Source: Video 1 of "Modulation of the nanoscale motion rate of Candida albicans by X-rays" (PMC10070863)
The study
The authors expose the yeast Candida albicans (ATCC 10231, fluconazole-susceptible) to X-rays, the antifungal fluconazole, or both, and measure small movements of whole cells by optical nanomotion detection, in which software tracks each cell's displacement from frame to frame in ordinary light microscope movies.

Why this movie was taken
It shows typical recordings of single cells 24 h after the start of the experiment. Four labelled pairs of panels, left to right: Control (not irradiated, untreated), FLC (1000 mg/L fluconazole), XR (600 Gy X-rays), FLC+XR (both). Each pair shows a non-budding cell (left) and a budding cell (right). The cells are unlabelled and not attached on purpose; they lie in liquid in a 150 µm deep chamber after 10 min of settling, at room temperature, 40× objective. Original recordings were 300 frames at about 6 frames per second; the playback speed of this file is not stated. No clock or scale bar.

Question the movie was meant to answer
How do non-budding and budding cells move in each of the four conditions?

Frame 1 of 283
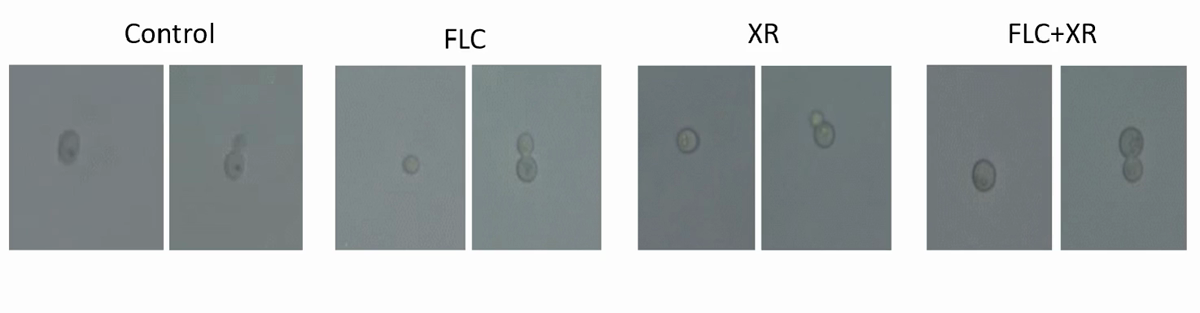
Each panel holds one Candida albicans yeast cell, or a mother with its bud, lying loose in liquid. Yeast has no flagella and cannot swim, so a whole cell shifts only through thermal jostling, drift, and possibly forces from its own activity: cytoskeletal transport, vacuole and organelle movement, ion and water flux across the membrane, wall growth. Nanomotion detection assumes that this last part falls when metabolism fails.

The two treatments strike different targets. Fluconazole blocks Erg11, starving the membrane of ergosterol, and usually halts growth rather than killing; X-rays break DNA and generate oxidants, which in yeasts can arrest division while metabolism continues. The movie therefore asks whether cells still move 24 h later.

At this moment all eight retain intact outlines, with no lysis or collapse, though shape alone cannot prove viability. The control mother carries a narrow bud at one pole and a dark inclusion, perhaps a vacuolar granule or lipid droplet. The irradiated mother also has a small bud, whereas the buds in both fluconazole conditions approach their mothers' size, so these pairs are late in budding or have failed to separate. With one cell per panel, that may simply reflect which cells were chosen. Motion cannot yet be judged.

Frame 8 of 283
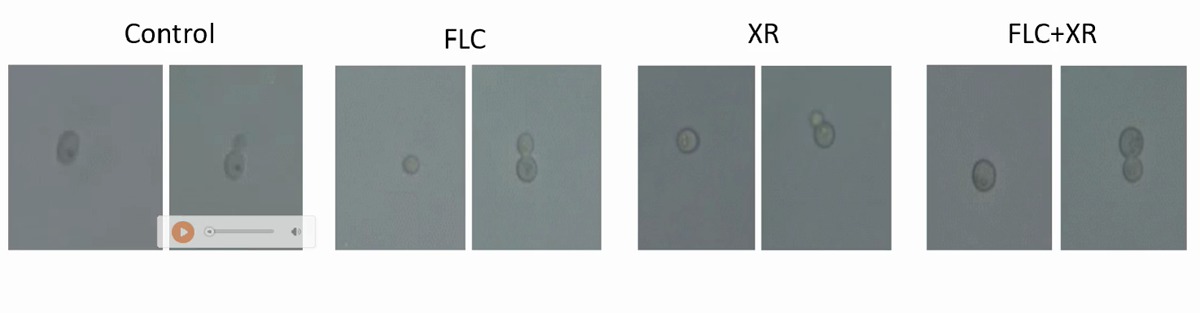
No cell visibly moves or changes shape over this interval, but for most of them that says nothing about metabolism. The panels are separate recordings being started by hand: only the non-budding control has begun to play, and the budding control is just being reached, so the stillness of all three treated pairs is that of paused images, not an effect of fluconazole or X-rays.

The non-budding control, the one cell that can be judged, keeps its oval outline and its dark inclusion toward one end, with no shift beyond that of its panel's edge. So brief a stillness is not surprising even in a living cell. A yeast about 5 µm across should diffuse only about a quarter of a micrometre between original frames, and less beside the chamber floor, where drag is higher. Any contribution from its own activity would have to be read over many frames, against that thermal background.

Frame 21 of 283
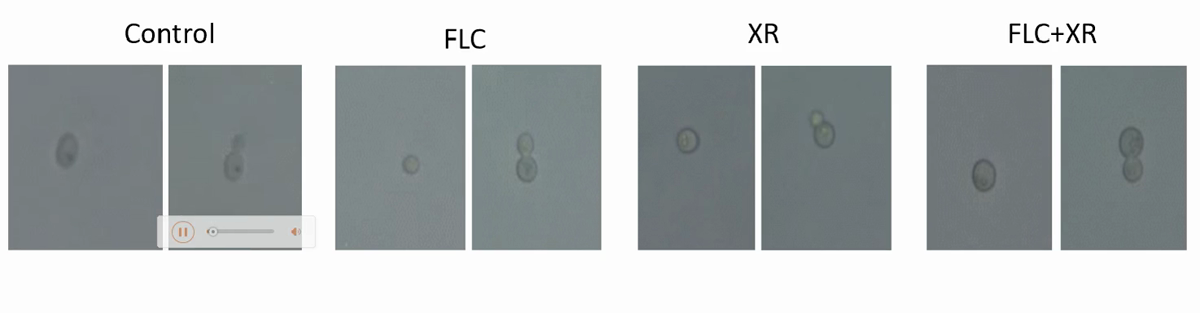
The non-budding control cell is now showing slight movement. Its long axis leans a little further over and then returns closer to upright, while its centre barely shifts and the dark inclusion stays near the same end. The whole cell is therefore rocking, and its contents are not being rearranged. Thermal torque alone could do this, since a free sphere 5 µm across should turn by roughly 8° in a second, somewhat less near the chamber floor. Metabolic forces may add to the motion, but this rocking cannot separate the two.

The budding control's recording has only just started. Mother and bud stay joined at the neck with no clear displacement or bending, and the mother's inclusion keeps its place. A joined pair is larger and longer than a single cell, so it should meet more drag and turn more slowly, even if equally active.

The six treated cells are still unchanged, as expected for recordings not yet started.

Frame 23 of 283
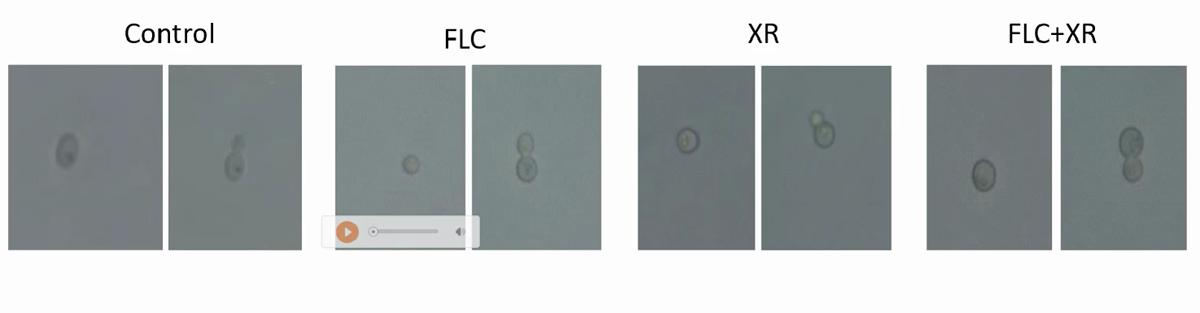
Neither control cell visibly moved over these two frames. The mother and bud keep the same spacing and angle, as expected while continuous cell wall at the neck holds them together as one rigid body. Any push on either part should therefore move the whole pair, so a budding cell is not simply two independently jostled cells. The bud looks fainter and less sharp than its mother, probably because it is tilted slightly out of the focal plane; later changes in its sharpness could then reveal rotation that sideways tracking would partly miss.

The mother's dark inclusion also stays in place. A granule floating freely in a vacuole often dances, but this interval is too short to tell whether this one is held.

The non-budding fluconazole-treated cell is still on a paused recording, so its stillness, like that of the other treated cells, says nothing yet about the drug or the radiation.

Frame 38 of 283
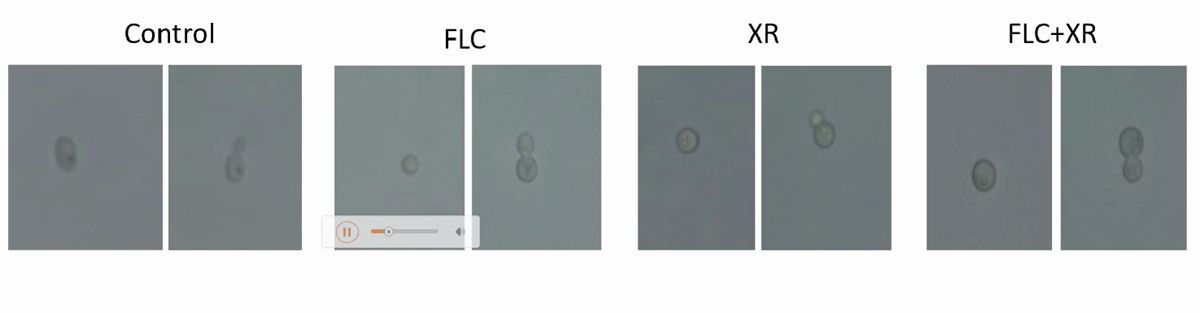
The control cells keep turning in place. The non-budding cell swings its long axis from leaning one way to leaning the other while its centre shifts only slightly. Its inclusion stays near the lower end, so the whole cell is rotating. The mother-bud pair also tilts a little: the bud moves slightly sideways and fades, while the mother's inclusion sharpens. That fits the rigid pair rolling through the focal plane better than flexing at the neck.

The non-budding fluconazole cell's recording has now started, and it holds its place and outline. If magnification is the same, it is the smallest cell here and should be jostled most by thermal motion, so this stillness is probably not metabolic loss alone; weak adhesion to the chamber floor could hold it. It is also round with no obvious inclusion, so rotation like that of the controls could go unseen. The other treated cells' recordings are still paused.

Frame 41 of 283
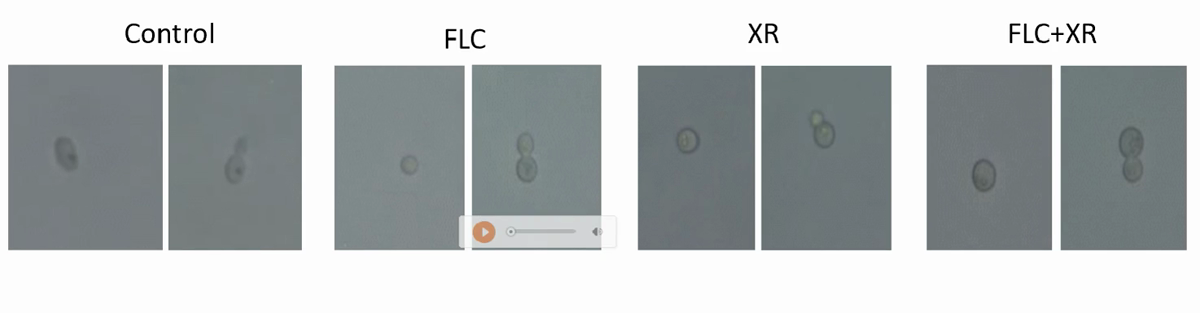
The non-budding control cell goes on turning the way it was already swinging: its long axis leans about 10° further over these three frames, while its centre moves by only a few hundredths of its width and the inclusion stays at the lower end. The whole body is pivoting almost in place. Thermal torque could turn a cell this size that far in a fraction of a second to a second, so the burst does not by itself require metabolic force. The control pair only shifts and tilts marginally, as more drag on a two-lobed body would predict. The non-budding fluconazole cell holds its position and outline, but it has been playing too briefly to call it less mobile than the controls.

The budding fluconazole pair is still a paused image, so only its shape can be read. Its two rounded bodies meet at a narrow neck, and the frame cannot show whether a septum has closed it. In other work, fluconazole made C. albicans daughters stay attached and bud again, forming three-lobed "trimeras" (PMC3958355). This pair has only two visible bodies, so ordinary late budding explains it equally well.

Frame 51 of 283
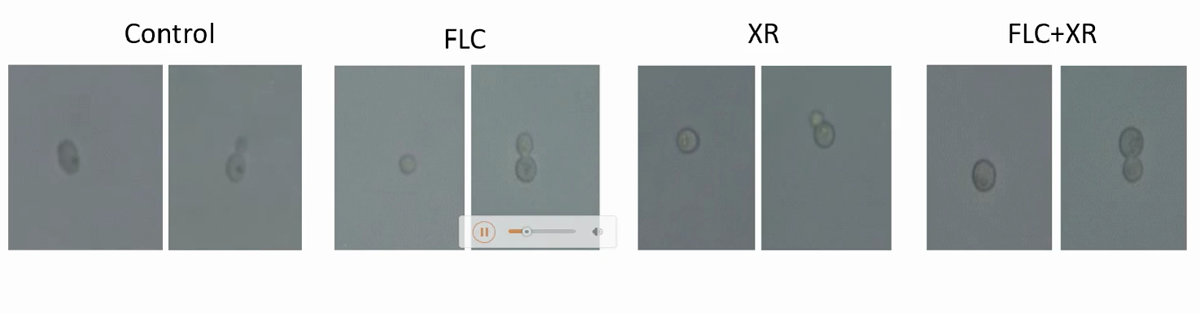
The control non-budding cell keeps rocking and wandering. Its long axis leans further over midway, then swings back to end slightly more upright than it began, while the cell creeps almost a fifth of its own width and its inclusion moves closer to one flank. A cell turning partly about its long axis would carry a fixed inclusion sideways like this, although movement of the inclusion inside the cytoplasm is also possible. The control mother and bud hardly change.

The single fluconazole cell now makes its first real move, creeping sideways by about a tenth of its width, with its rim a little less distinct, perhaps from a small change in height or focus. A step of this size is within thermal jostling.

The budding fluconazole pair's recording has now started. Its slight sideways step matches that of its panel's edge, so it is not cell motion; both bodies keep their alignment, neck and internal texture. A large two-lobed body should turn slowly in any case, so this short stillness cannot be assigned to ergosterol loss.

The irradiated and doubly treated cells are still unchanged, as expected for recordings not yet started.

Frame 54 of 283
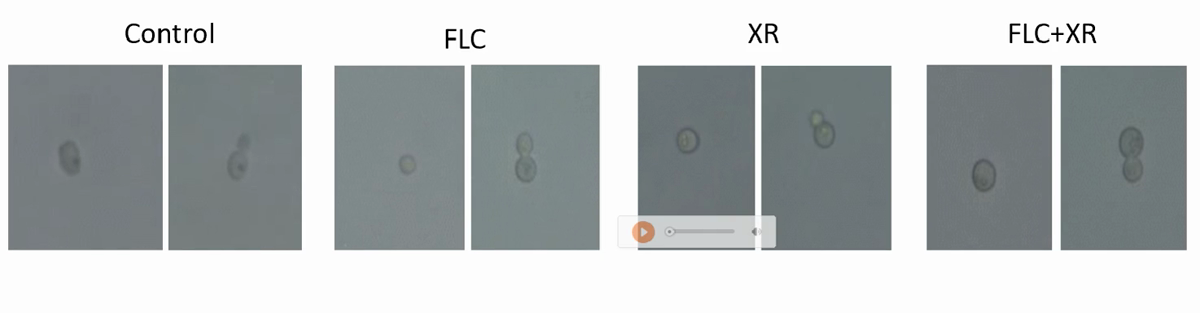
The control mother and bud have made a small move together: both bodies edge sideways in the same direction, with the neck joining them throughout. The bud also looks slightly broader, too quickly for growth, so a small tilt through the focal plane is more likely. This supports the rigid-pair reading, but a step this size lies within thermal jostling and does not demonstrate metabolic force. The non-budding control creeps only marginally, and both fluconazole cells hold their positions, still over too short a time to rank them against the controls.

The irradiated non-budding cell is about to be played but is still a paused image, so its stillness says nothing about X-ray damage. It keeps a continuous rim and a rounded internal body off to one side, possibly a vacuole or lipid-rich inclusion. If that body is fixed inside the cell, its later position can reveal rotation that this nearly round outline would hide.

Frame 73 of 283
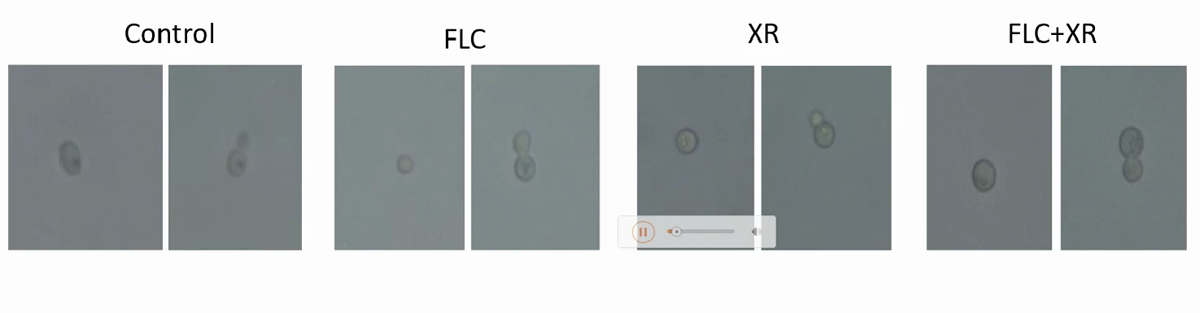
The fluconazole-treated cells now move too. The upper body of the pair leans slightly to one side of the lower one and loses sharpness, while the neck still joins them. This fits the rigid two-lobed body tilting through the focal plane, as the control pair did, rather than bending at the neck. The single fluconazole cell creeps sideways by a small fraction of its width, which weakens my earlier suggestion that adhesion holds it; any tether must be loose. Fluconazole usually arrests growth without stopping metabolism, so continued activity would be plausible, but thermal motion would also move a dead cell this much.

The irradiated non-budding cell's recording has just started. Its only step matches that of its panel's edge, and its internal body stays off-centre on the same side, so no rotation shows yet. Both controls make only slight shifts. The irradiated budding cell and both doubly treated cells are still paused images.

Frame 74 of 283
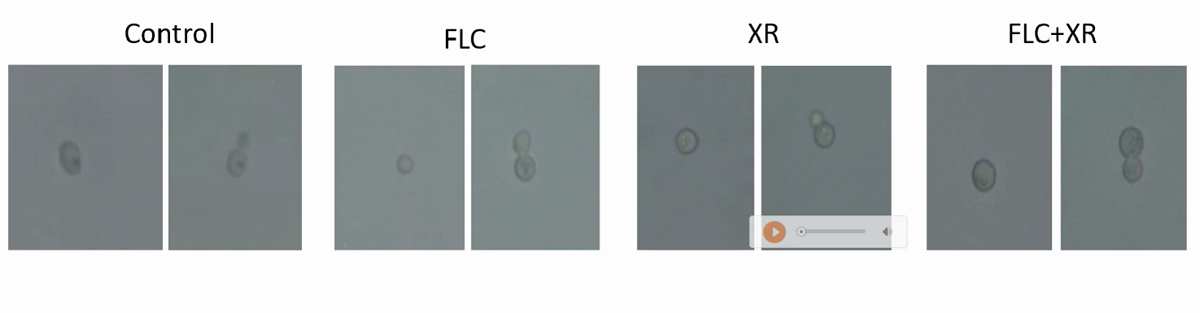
No cell visibly moves over this single frame, which is too short for either thermal jostling or metabolic force to show. The irradiated mother and bud are about to be played but are still a paused image, so their stillness says nothing about X-ray damage.

Their shape does offer a starting point. In other work, DNA damage holds budding yeast before mitosis as large-budded dumbbells, and in *C. albicans* checkpoint signalling can drive buds to elongate. This bud is small and rounded, matching neither pattern, but one chosen cell cannot show whether the checkpoint acted or when this bud formed. The bud's bright centre is probably light focused by a small body lying at a slightly different height from its mother, though dense contents could add to it. If so, later changes in that brightness could reveal the pair tilting.

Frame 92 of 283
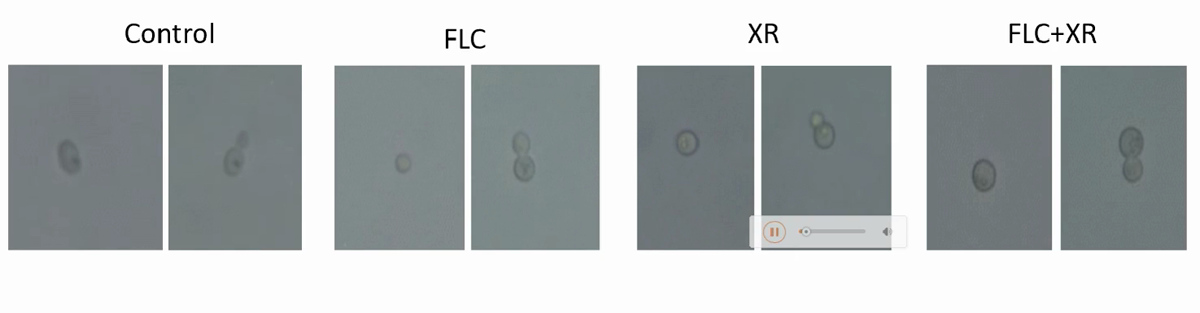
The irradiated non-budding cell can now begin to be judged, and it mostly creeps. It moves steadily in one direction by about a twentieth of its width, with almost no sideways wander, while its off-centre internal body blurs a little but stays on the same side. The blurring could be a slight change in height; it does not by itself show a roll. One-way creep with so little jitter looks more like slow drift, of the liquid or of the view, than like the irregular rocking of the control, and a dead cell would drift as well.

The irradiated mother and bud have only just started playing. They keep their spacing and angle, and the bud's bright centre persists, so no tilt is evident yet.

The control pair edges sideways together, leans about five degrees further over and the mother's inclusion looks nearer its centre line, consistent with more rigid-body tilting. The single fluconazole cell creeps marginally and its rim stays faint. Both doubly treated cells are still paused images.

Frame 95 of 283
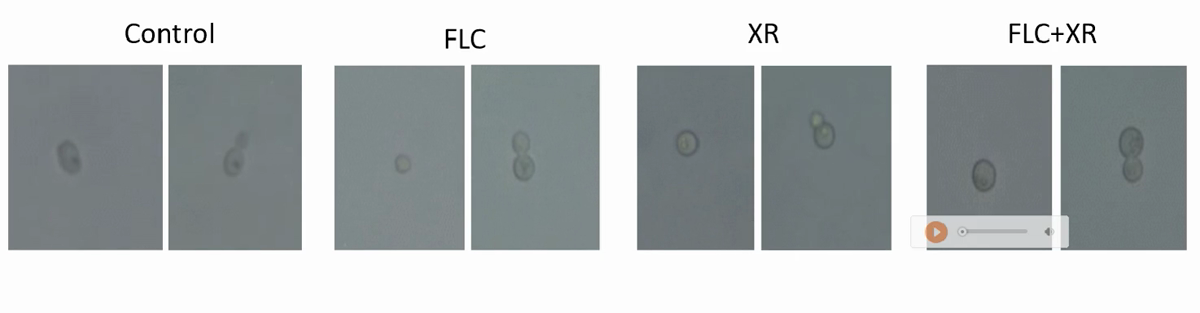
None of the playing cells makes a clear move over these three frames. The control, fluconazole and irradiated cells all keep their positions and tilts within frame-to-frame flicker, so this interval does not help rank the treatments.

The non-budding doubly treated cell is about to be played but is still a paused image, so only its structure can be read. Its oval rim is continuous and its contents fill the outline, with no shrinkage from the wall, so it shows no gross collapse after the combined treatment. A yeast wall can hold its shape after death, however, so this does not establish a working membrane or metabolism. A small round body near the lower end, possibly a vacuole or lipid droplet, and the oval outline give two orientation marks. If the body shifts while the outline stays put, the cell is rolling about its long axis or its contents are moving; if both turn together, the whole cell is rotating.

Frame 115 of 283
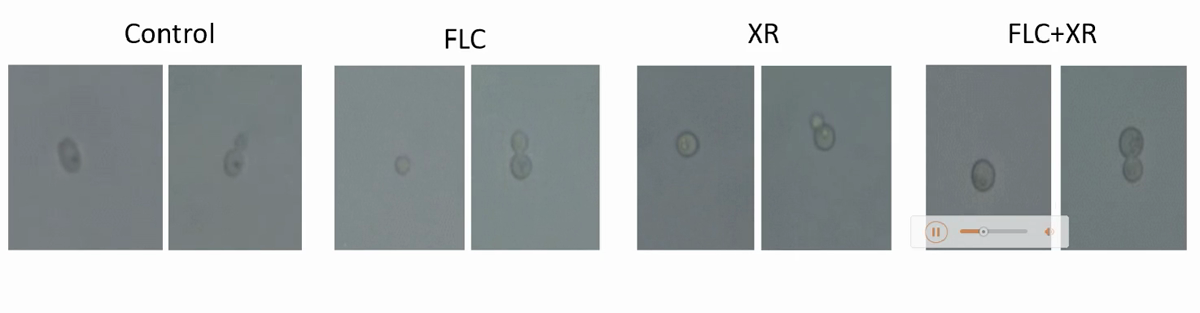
The fluconazole mother-bud pair makes the clearest move, edging sideways by about a tenth of a cell width. Both bodies go the same way and keep their neck and alignment, so the joined walls are again moving as one rigid unit. Ergosterol loss has not immobilised this pair, but a step this small is also expected from thermal jostling or slow drift.

In the irradiated non-budding cell, the brightest part of the internal material now lies lower along the same flank, instead of near the upper end, while the rim barely changes. A slight roll or change in height would bring a different part of the body into focus, and movement of the material itself is also possible. The irradiated pair shifts slightly together, in the same direction as the single irradiated cell's creep, as a shared slow drift would do. The control cells only creep.

The non-budding doubly treated cell has now begun playing and keeps its outline, tilt and position. Its inclusion looks fainter but stays near the lower end, with no clear rotation. The player's time marker jumped ahead at the start, so its stillness is known only from the few frames since, too few to show reduced activity. Its budding counterpart is still paused.

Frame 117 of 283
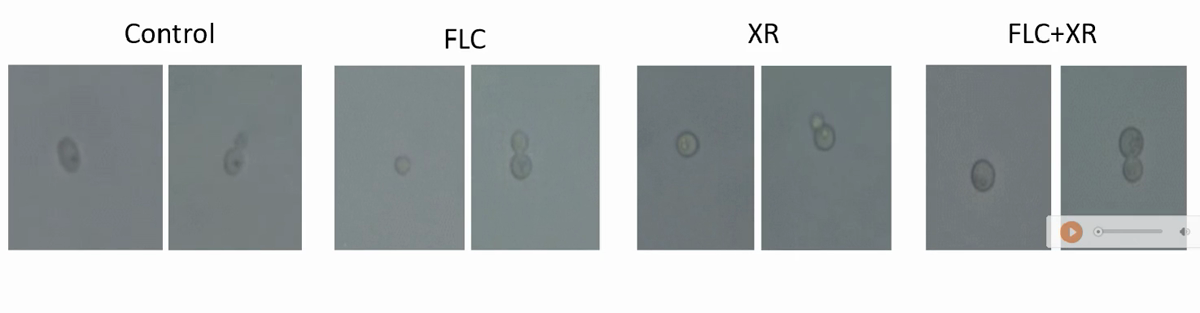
No playing cell makes a clear move over these two frames. The non-budding doubly treated cell keeps its outline, tilt and faint lower inclusion, so it shows no rolling yet, but the interval is too short to suggest lost activity.

The budding doubly treated pair is about to be played and is still a paused image, so only its form can be read. Its bud nearly matches its mother in size, and both bodies have continuous rims and a narrow neck. A large-budded dumbbell is the form that a DNA-damage arrest before mitosis would predict, and delayed separation under fluconazole could also produce it. The unirradiated fluconazole pair looks much the same, however, so the shape cannot be credited to X-rays, and ordinary late budding remains possible. If the pair is as rigid as the others, both lobes should shift or tilt together once it plays, whether the push is thermal or metabolic.

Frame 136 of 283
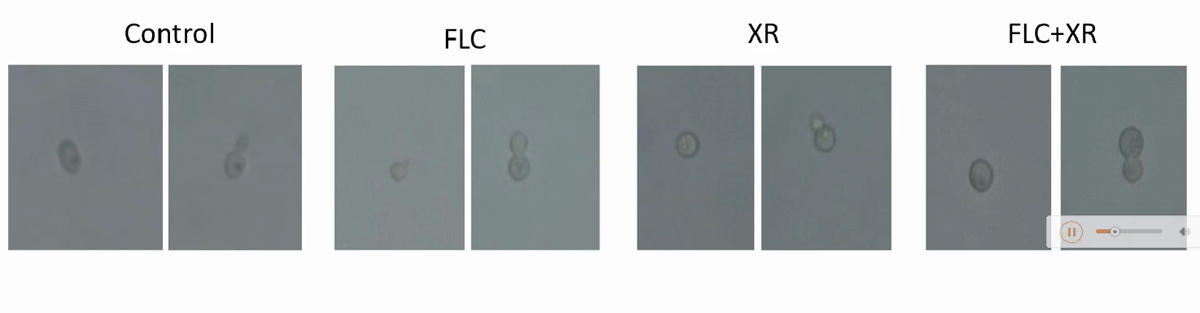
The single fluconazole cell makes the most informative move so far: it travels downward and sideways by about a third of its width, mostly between frames 120 and 129, while a small, faint lobe comes into view on its upper side. Bud growth takes tens of minutes, so this lobe was probably present already and has been brought into view by rotation. It could be a small bud that was hidden above or below the cell, or a fragment stuck to the wall or drifting alongside. If it is a bud, the non-budding label is doubtful and the earlier plain round outline was partly a matter of viewing angle. The turn also shows that this cell is not held rigidly to the floor, although thermal torque would suffice to cause it. From about frame 130 its image stops changing altogether, so the recording has probably ended and its abrupt stillness is not the cell's.

The fluconazole pair edges sideways as a unit, and the single doubly treated cell creeps slightly. The doubly treated pair has now started playing and keeps its position, alignment and neck. Its large two-lobed body should turn slowly, so this brief stillness does not show that the combined treatment stopped metabolism. The controls and irradiated cells change little.

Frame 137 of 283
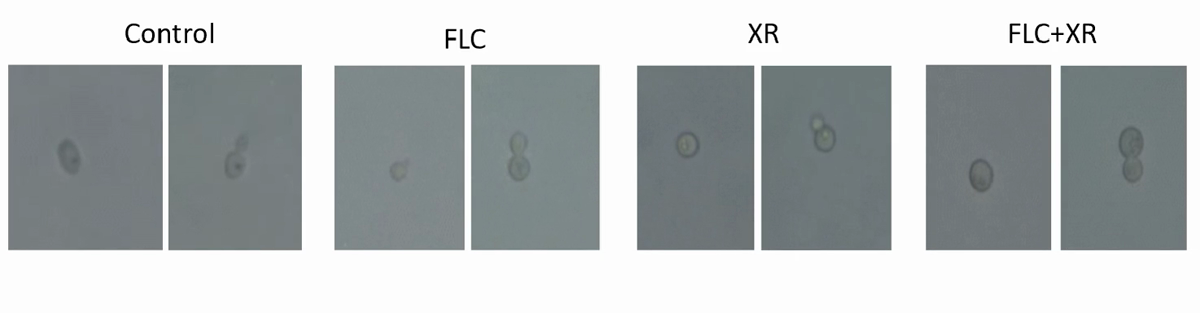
No cell visibly moves over this single frame, as expected when neither thermal jostling nor metabolic force has had time to shift a body this size. The recordings of all eight cells have now been started, but the single fluconazole cell's image has been frozen for several frames and its clip has probably ended. Stillness in a treated cell can therefore still be that of a stopped recording, and must be told apart from a living image by whether the surrounding liquid flickers at all. The small lobe on this cell was present over the last several live frames, so it was not one frame's flicker, but its presence now adds nothing.

The doubly treated pair keeps its neck and alignment. Its larger, upper body, probably the mother, holds darker, uneven material toward one flank, perhaps organelles or a vacuole edge, while the smaller body looks smoother. That unevenness is a useful mark: if it shifts while the two-lobed outline stays put, the pair is rolling about its long axis or its contents are moving. Cytoplasmic rearrangement would point more toward activity than rolling would, though granules can also diffuse in a dead cell.

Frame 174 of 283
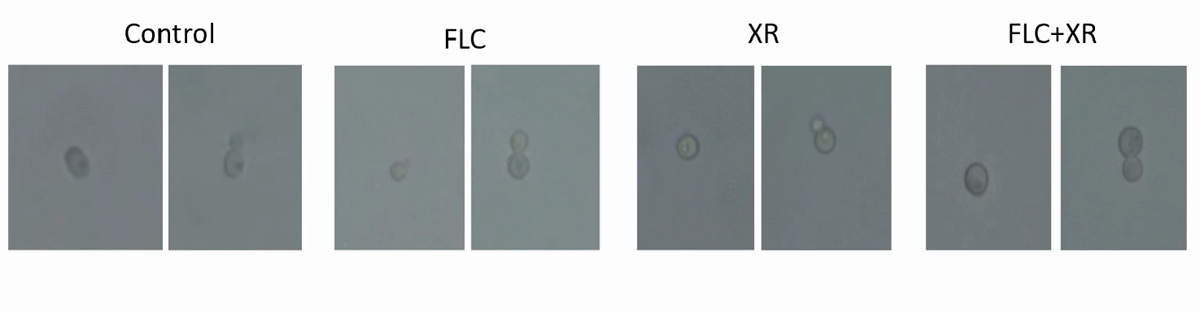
The non-budding control cell makes its largest excursion yet, about a quarter of its own length diagonally. Most comes in the first half, as the oval leans over and then looks shorter, probably because one end tips out of the focal plane; then it only creeps. If the film keeps the original frame rate, this spans about six seconds, and free diffusion alone could carry a 5 µm cell that far. A burst followed by a lull therefore does not require metabolic force.

The non-budding doubly treated cell also travels, fairly steadily but less far, by about a quarter of its width, and keeps its internal contrast and tilt. The combined treatment has not immobilised it, though slow drift would move a dead cell too.

The control pair turns about ten degrees more upright, its bud stays faint and the mother's inclusion moves toward one flank, again as one tilting and rolling body. The irradiated bud's bright centre persists, so it gives no sign of tilt. The fluconazole pair shifts a little along its length and turns slightly, until its image stops changing near frame 149, when its recording has probably ended; the single fluconazole image is frozen throughout. The doubly treated pair barely moves and its uneven material stays on the same flank, but it makes one brief sideways nudge and returns. Its size and drag could explain some of that stillness, or contact with the chamber floor may hold it.

